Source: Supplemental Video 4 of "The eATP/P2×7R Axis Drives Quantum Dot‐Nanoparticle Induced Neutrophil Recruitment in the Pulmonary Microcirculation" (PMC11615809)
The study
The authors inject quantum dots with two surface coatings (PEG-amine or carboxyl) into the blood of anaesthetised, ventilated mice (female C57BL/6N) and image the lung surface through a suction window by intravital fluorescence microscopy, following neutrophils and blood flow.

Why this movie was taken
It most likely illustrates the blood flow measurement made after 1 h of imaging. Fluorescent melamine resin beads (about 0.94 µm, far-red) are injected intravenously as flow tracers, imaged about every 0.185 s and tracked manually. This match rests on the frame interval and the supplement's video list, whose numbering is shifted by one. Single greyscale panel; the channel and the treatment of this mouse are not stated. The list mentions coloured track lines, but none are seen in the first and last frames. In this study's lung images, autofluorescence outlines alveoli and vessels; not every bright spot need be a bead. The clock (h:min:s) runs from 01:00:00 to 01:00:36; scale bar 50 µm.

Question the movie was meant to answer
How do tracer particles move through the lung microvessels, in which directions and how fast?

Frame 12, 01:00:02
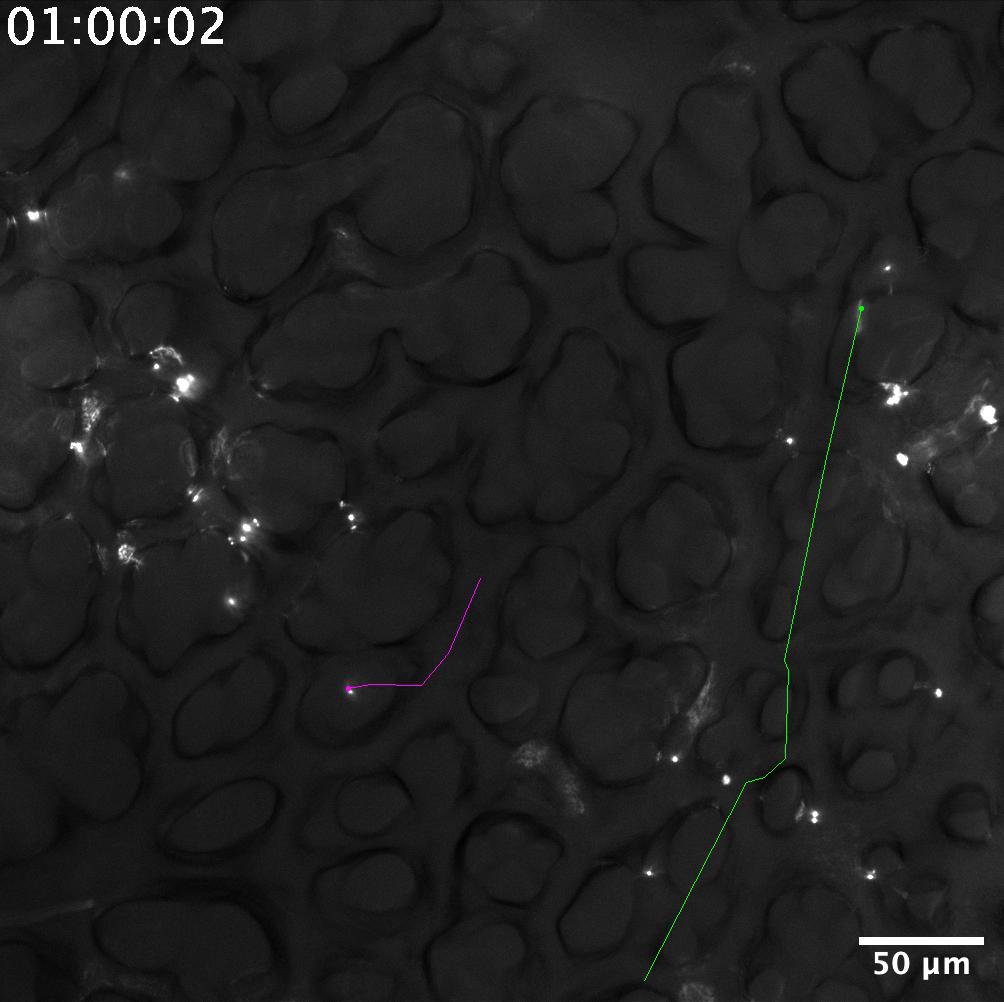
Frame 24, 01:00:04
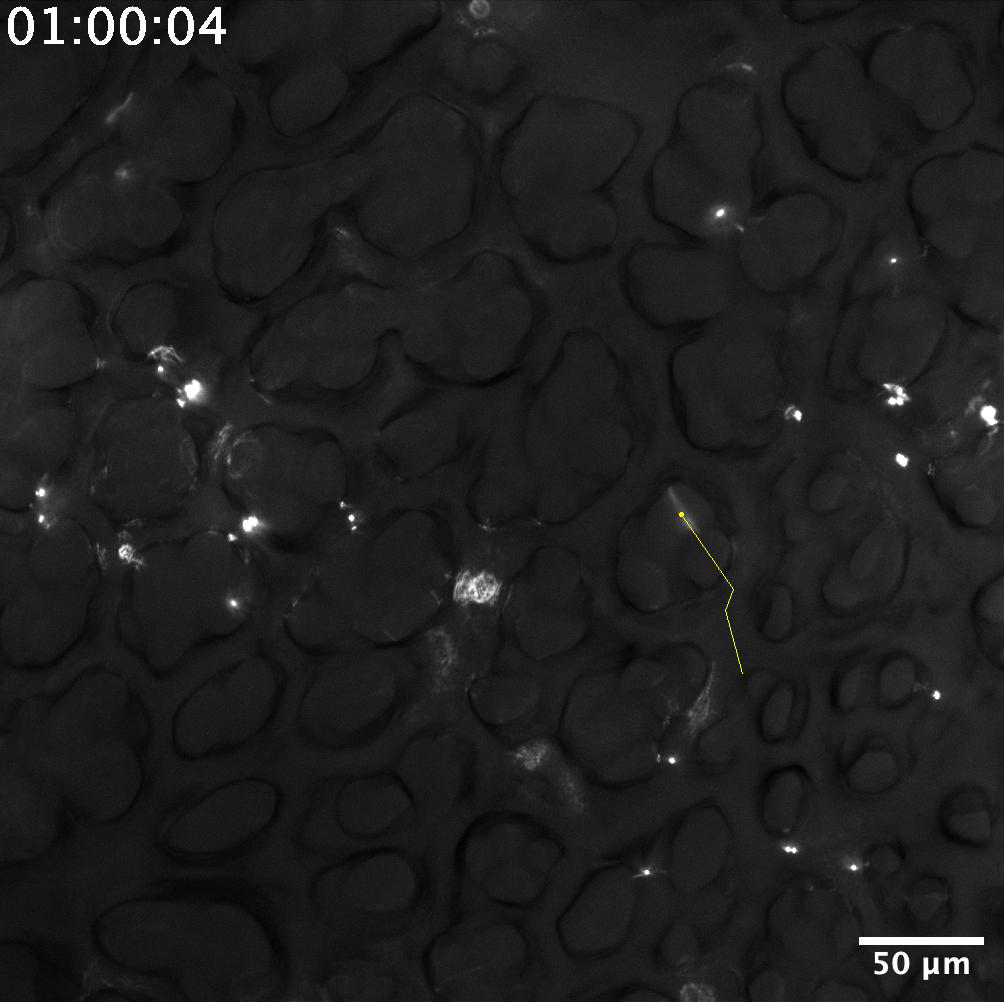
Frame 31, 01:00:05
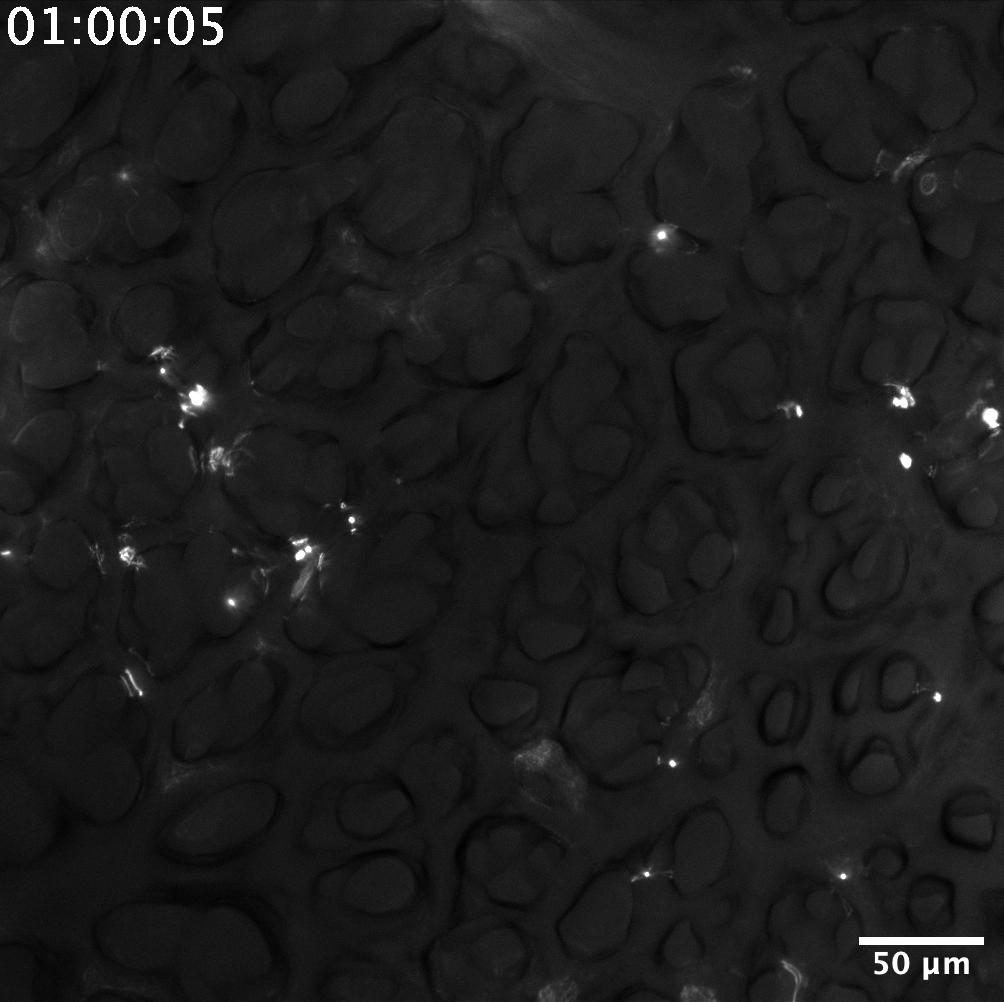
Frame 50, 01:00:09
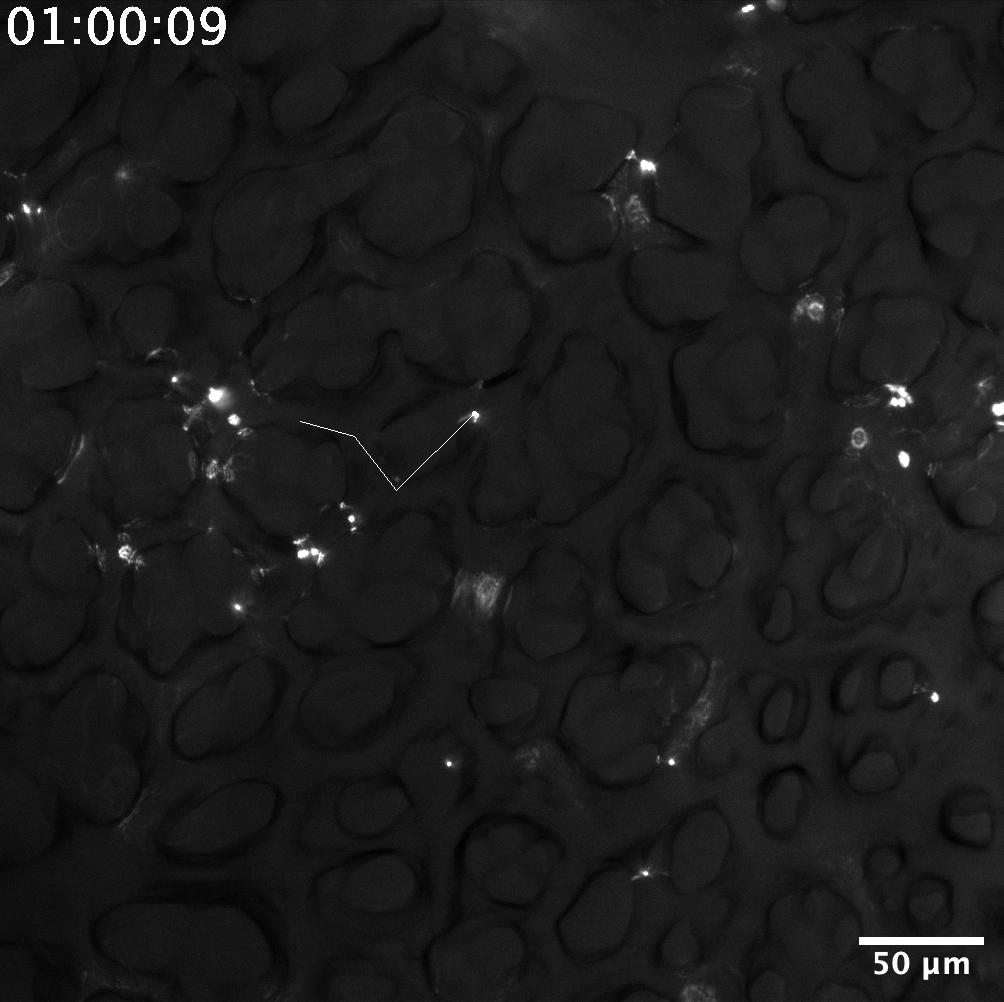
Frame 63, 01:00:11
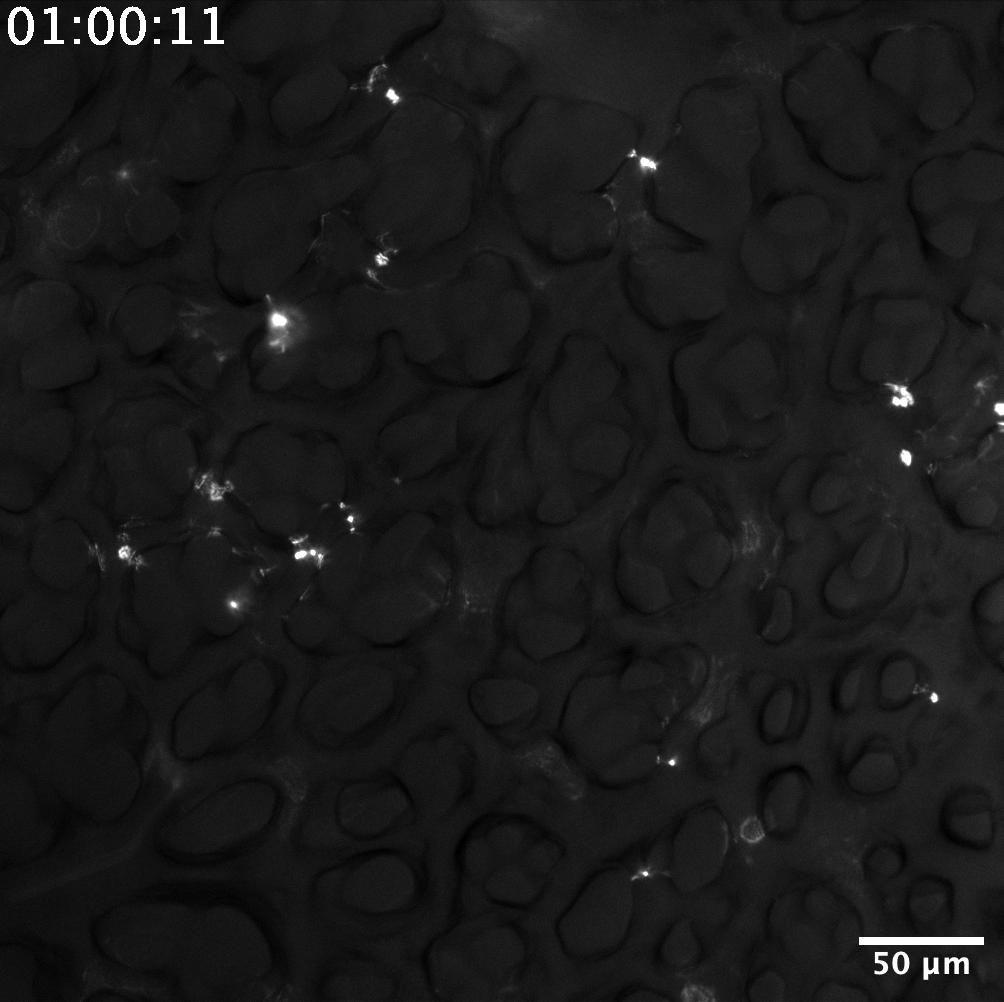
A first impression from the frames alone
A recurrent fast lane that appears as streaks and seems to carry no tracks. Seen: long, thin, often wavy streaks recur around the same alveoli in many separate frames (for example 23, 57, 80, 86, 113, 131, 154, 160 and 181). Some span much of an alveolar margin, yet none of the coloured tracks shown in the contact sheets lies there. The notes reported individual streaks, but not that they reuse one neighbourhood. Inference: this is a second persistent preferred route, faster than the tracked corridor, so manual linking of compact beads is biased toward slower vessels. The speed map is then truncated exactly where flow is highest.

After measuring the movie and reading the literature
Fast lung vessel seldom entered by bead tracks
In one corner of this single mouse-lung movie, 33 of 63 long bead streaks share a branching vessel that is probably a small collecting vein, yet only one of the 21 drawn bead tracks reaches it.

Blood at the lung surface passes through narrow capillaries and gathers into small veins. The first reader saw long streaks returning to one corner and proposed a fast route that tracking missed.

What could not be settled comes first. A test of flow direction over 30 streak frames was null (p=0.19 upstream, 0.64 downstream). The bead exposure is not stated in the passages read. No count of all beads per vessel was made. No other opened movie shows beads.

The streaks are real. All nine listed frames show one. After removing eight drawn white lines, 33 of 63 long streaks fall in a corner that is 11% of the field, spread evenly in time. In 30 of 33, both neighbouring frames are dark along the same path, so these are passing beads. Another 30 long streaks lie elsewhere, so the lane is not unique.

Overlaid, the streaks draw branches joining a trunk that leaves at the left edge. The claim that no track enters is wrong: 1 of 21 does. The magenta track moves at 54-181 µm/s in a capillary, then at 490 µm/s in the trunk. This single track suggests a collecting venule; a feeding arteriole is not excluded. The other side of the same data: an equal 490 µm/s step, and 5 of the 6 steps above 400 µm/s, lie outside the lane, so tracking does catch fast beads elsewhere.

Speed is bounded, not measured. Streak length over the frame interval gives 238-582 µm/s, median 352, which overlaps the control plot, whose top point is near 380. For 17 streaks still mid-trunk, leaving the field by the next frame needs a median of 753 µm/s, but 5 of the 17 had a possible continuation and others may have gone out of focus. With the 50 ms exposure of a later paper, speeds would be 0.9-2.2 mm/s; that exposure is an inference here.

One of 86 coloured steps ends in the lane. Long streaks are by nature fast beads, so this shows that these fast beads were seldom tracked, not what share of all beads was missed. Averaging also hides them: the magenta track averages 175 µm/s.

The passages and flow plots of the paper that I opened do not report this lane. The nearest paper opened uses the same bead method (PMC12594175); another notes that fast lung vessels are hard to measure (PMC6435642). What remains new is one counted example in one movie. Whether it affects the group comparison cannot be told.

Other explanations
1. Feeding arteriole (flow rightward): fits the branching shape and is not excluded by the null direction tests. Against: the one track entering runs the other way. Probability 0.25.
2. Streaks are drawn lines or fixed autofluorescence: against, 30 of 33 are absent in both neighbouring frames, and all 33 are softer than the white overlays. Probability 0.02.
3. Ordinary speed with an exposure nearly filling the interval: for it, the full-interval bound has median 352 µm/s and minimum 238, inside the control range, and 5 of 17 had a possible continuation. Against: 12 of 17 had none; elongation of tracked beads averaged only about 0.16 of a step, a noisy measure. Probability 0.2.
4. Beads vanish because the trunk goes out of focus: for it, streaks blur and dim at the left. It would remove the 753 µm/s figure but not the length bound. May act alongside the main reading; probability that it contributes 0.5.
5. The 21 tracks are only an illustration and other fast vessels were measured: for it, treated groups have a few points near 550-600 µm/s. Not excluded.

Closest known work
Nearest: PMC12594175 (opened by passages), a later lung study with the same type of microscope and melamine beads, manually tracked at about 2.5 frames/s, 10 beads per mouse, 50 ms bead exposure. Same method and potential limit; the passages read do not discuss fast vessels or streaks.
PMC6435642 (opened by passages): lung grafts in mouse skinfold chambers; centreline red cell speed up to a mean of 1.3 mm/s, vessels classed by collecting versus distributing flow, speed said to be perhaps underestimated. Same idea; differs in grafts and red cells.
PMC11684946 (opened by passages): simulated alveolar capillaries, mean 0.39 mm/s, with a 2.3 mm/s arteriolar inlet; a model, not tracking.
PMC6048163 (abstract only): vessel classes identified from red cell speed, direction and morphology.
Left as new: only the concrete count in this movie, 33 of 63 long streaks against 1 of 21 tracks.

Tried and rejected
A threshold-based streak finder merged blurred patches and track lines; a geodesic ridge run returned nothing and was replaced. The colour-based track list missed two white tracks, and eight white-line objects first counted as streaks were removed. The exposure estimate from bead elongation was noisy, median 0.14, quartiles 0.07-0.23, and is not used for speed. Direction tests were null (p=0.19 and 0.64). Pairing frames 104-105 as one bead was rejected by eye: different branches. Five searches on lung vessel speeds or tracking bias found no direct match. No calls remained for further tests.

